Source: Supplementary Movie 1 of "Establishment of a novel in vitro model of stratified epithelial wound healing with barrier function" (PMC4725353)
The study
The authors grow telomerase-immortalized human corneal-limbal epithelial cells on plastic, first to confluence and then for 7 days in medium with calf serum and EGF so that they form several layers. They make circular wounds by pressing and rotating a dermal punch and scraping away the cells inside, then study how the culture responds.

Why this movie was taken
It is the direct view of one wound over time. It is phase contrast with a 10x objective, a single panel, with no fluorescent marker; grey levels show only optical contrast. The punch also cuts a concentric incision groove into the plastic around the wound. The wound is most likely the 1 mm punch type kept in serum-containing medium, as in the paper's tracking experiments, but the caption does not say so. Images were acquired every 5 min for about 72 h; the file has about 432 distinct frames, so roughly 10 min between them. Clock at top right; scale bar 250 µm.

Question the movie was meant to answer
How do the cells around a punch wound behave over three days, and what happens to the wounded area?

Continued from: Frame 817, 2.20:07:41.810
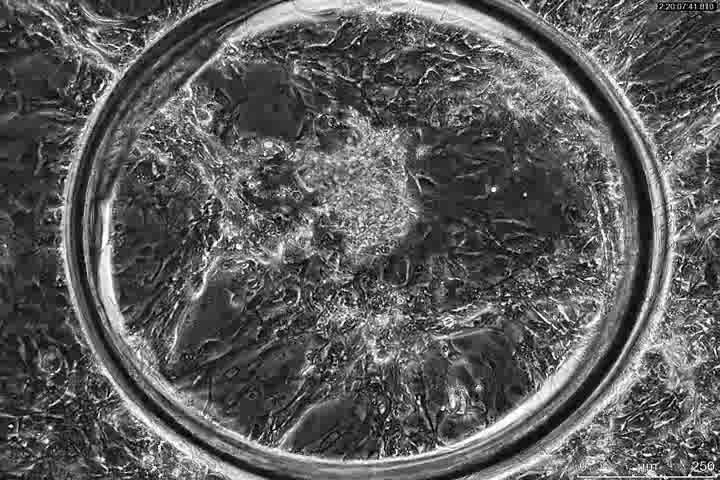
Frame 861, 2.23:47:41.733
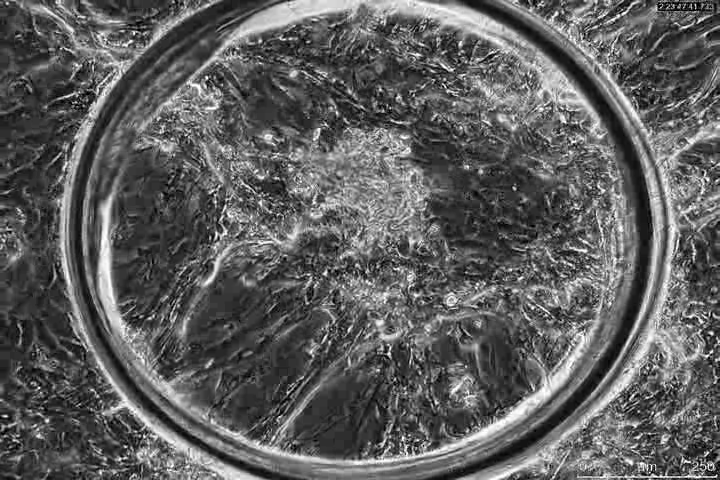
The epithelium restores cell texture to the upper-left zone, the last smooth area beside the remnant. About 120 µm across, it shrinks gradually until texture crosses nearly all of it by about 71.8 h. That is consistent with crawling from several sides, at roughly 15 to 20 µm/h per edge, although very thin cells gaining contrast would look similar.

Cells also align. Long, parallel profiles now cross the smooth lower-left area, which makes a lasting blister less likely there, and the curved border near the lower rim straightens into a strand running inward, probably under tension. The lower-rim patch beside it stays smooth, but a few slender cell profiles run across it, so it is probably a thin covered layer and not an opening. Cell texture becomes denser right of the remnant, whose edge re-extends by about 40 µm over most of its height while its outline softens, suggesting closer integration with its neighbours.

The three-day response is therefore delayed, uneven collective closure followed by remodelling, in which parts of the new sheet thin out and fill again. Ridges and overlaps hint at layering, but a rebuilt stratified tissue is not demonstrated.

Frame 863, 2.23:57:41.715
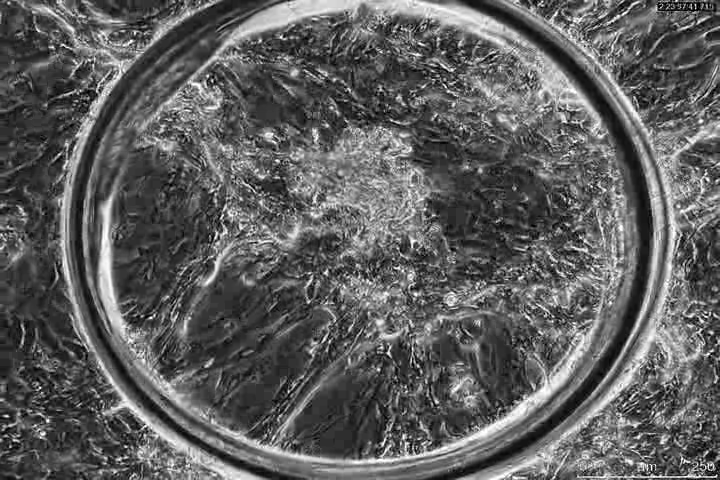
The epithelium makes no resolvable advance in these last ten minutes. At the recent 15 to 20 µm/h, each edge would crawl only about 3 µm, too little to see here. The ridge left of the remnant, the strand running inward from the lower rim and the long, parallel cells at lower left all hold their positions. Whatever tension they carry is probably near balance over minutes, unlike during the abrupt peeling near 53 h. The remnant keeps its soft outline among its neighbours, and small texture changes within it are no more than flicker.

A smooth patch under about 100 µm across persists at the upper left. It probably holds very flat cells, since that zone has carried cell texture before, though a last small opening is not excluded and compression flattens weak texture there. The movie thus ends with the wound almost entirely re-covered, while complete closure and restored layering remain unproven.

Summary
A stratified corneal-limbal epithelium repairs a wound mainly by collective crawling. In other epithelia, marginal cells extend lamellipodia while cadherin junctions keep followers attached, and division replaces lost cells; none of these molecules is visible here. At 0 h the punched floor was essentially bare, apart from a scraped cell remnant. After a long lag, cells emerged on the left inner lip of the groove by about 13 h and formed a cohesive band there by 19 h, with a thin band starting along the lower lip. Flat leaders advanced mostly at roughly 10–20 µm/h, followed by thicker, probably overlapping cells. The upper right joined from about 28–29 h and the right lip from about 37 h. The sheet reached the remnant by about 36.5 h. Cell texture covered roughly half of the open floor by 32 h, three-quarters by 40 h and 95% by 52 h, when the last large gap had closed. Rearrangement then dominated: remnant cells peeled and shed, strands formed, and areas already covered, at the upper left and along the lower rim, turned smooth. The upper-left one lost texture from about 51 h and regained most of it by 72 h.

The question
The movie answers this partly. It shows clearly that cells around the punch wound enter late and unevenly, mostly as a connected sheet, and re-cover nearly all of the wounded area within three days. The evidence is the bare floor at 0 h, the left-sided band at 21.9 h, fronts around most of the rim at 45.1 h, near-complete cover by about 51 h and again at 72 h. The movie does not show whether closure is complete, because very thin cells give little contrast. It also cannot separate division from migration, or establish layering. In cultured mouse corneal epithelium migration starts within two hours (PMC1563477), so the 13-hour lag is long, but one wound without a groove-free control cannot prove that the groove caused it.

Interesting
First, the scraped remnant released a few motile cells within ten hours, yet never spread as a sheet; later its outline softened among incoming cells. Its cells may survive but adhere poorly, or be replaced. Early motility is fairly certain, integration less so. Differently labelled remnant and rim cells, with a death dye, would test this.

Second, thick ridges followed the fronts and narrowed into strands. They could be multicellular tension cables or folds of overlapping cells. The ridges are clear, tension is moderately likely. Laser cutting would reveal recoil; confocal actin and nuclear staining would separate cables from folds.

Third, cover was not a one-way process. The upper-left floor carried cell texture by about 48 h, turned smooth by 57 h without reaching the blankness of bare floor, then filled again; a densely cellular area at the lower rim also turned smooth beside a growing strand. Thicker cells may gather into strands and leave a thin layer, or the sheet may briefly reopen. The loss of texture is fairly certain, its cause is not. Confocal imaging of membrane-labelled cells, with and without myosin inhibition, would tell thinning from reopening.

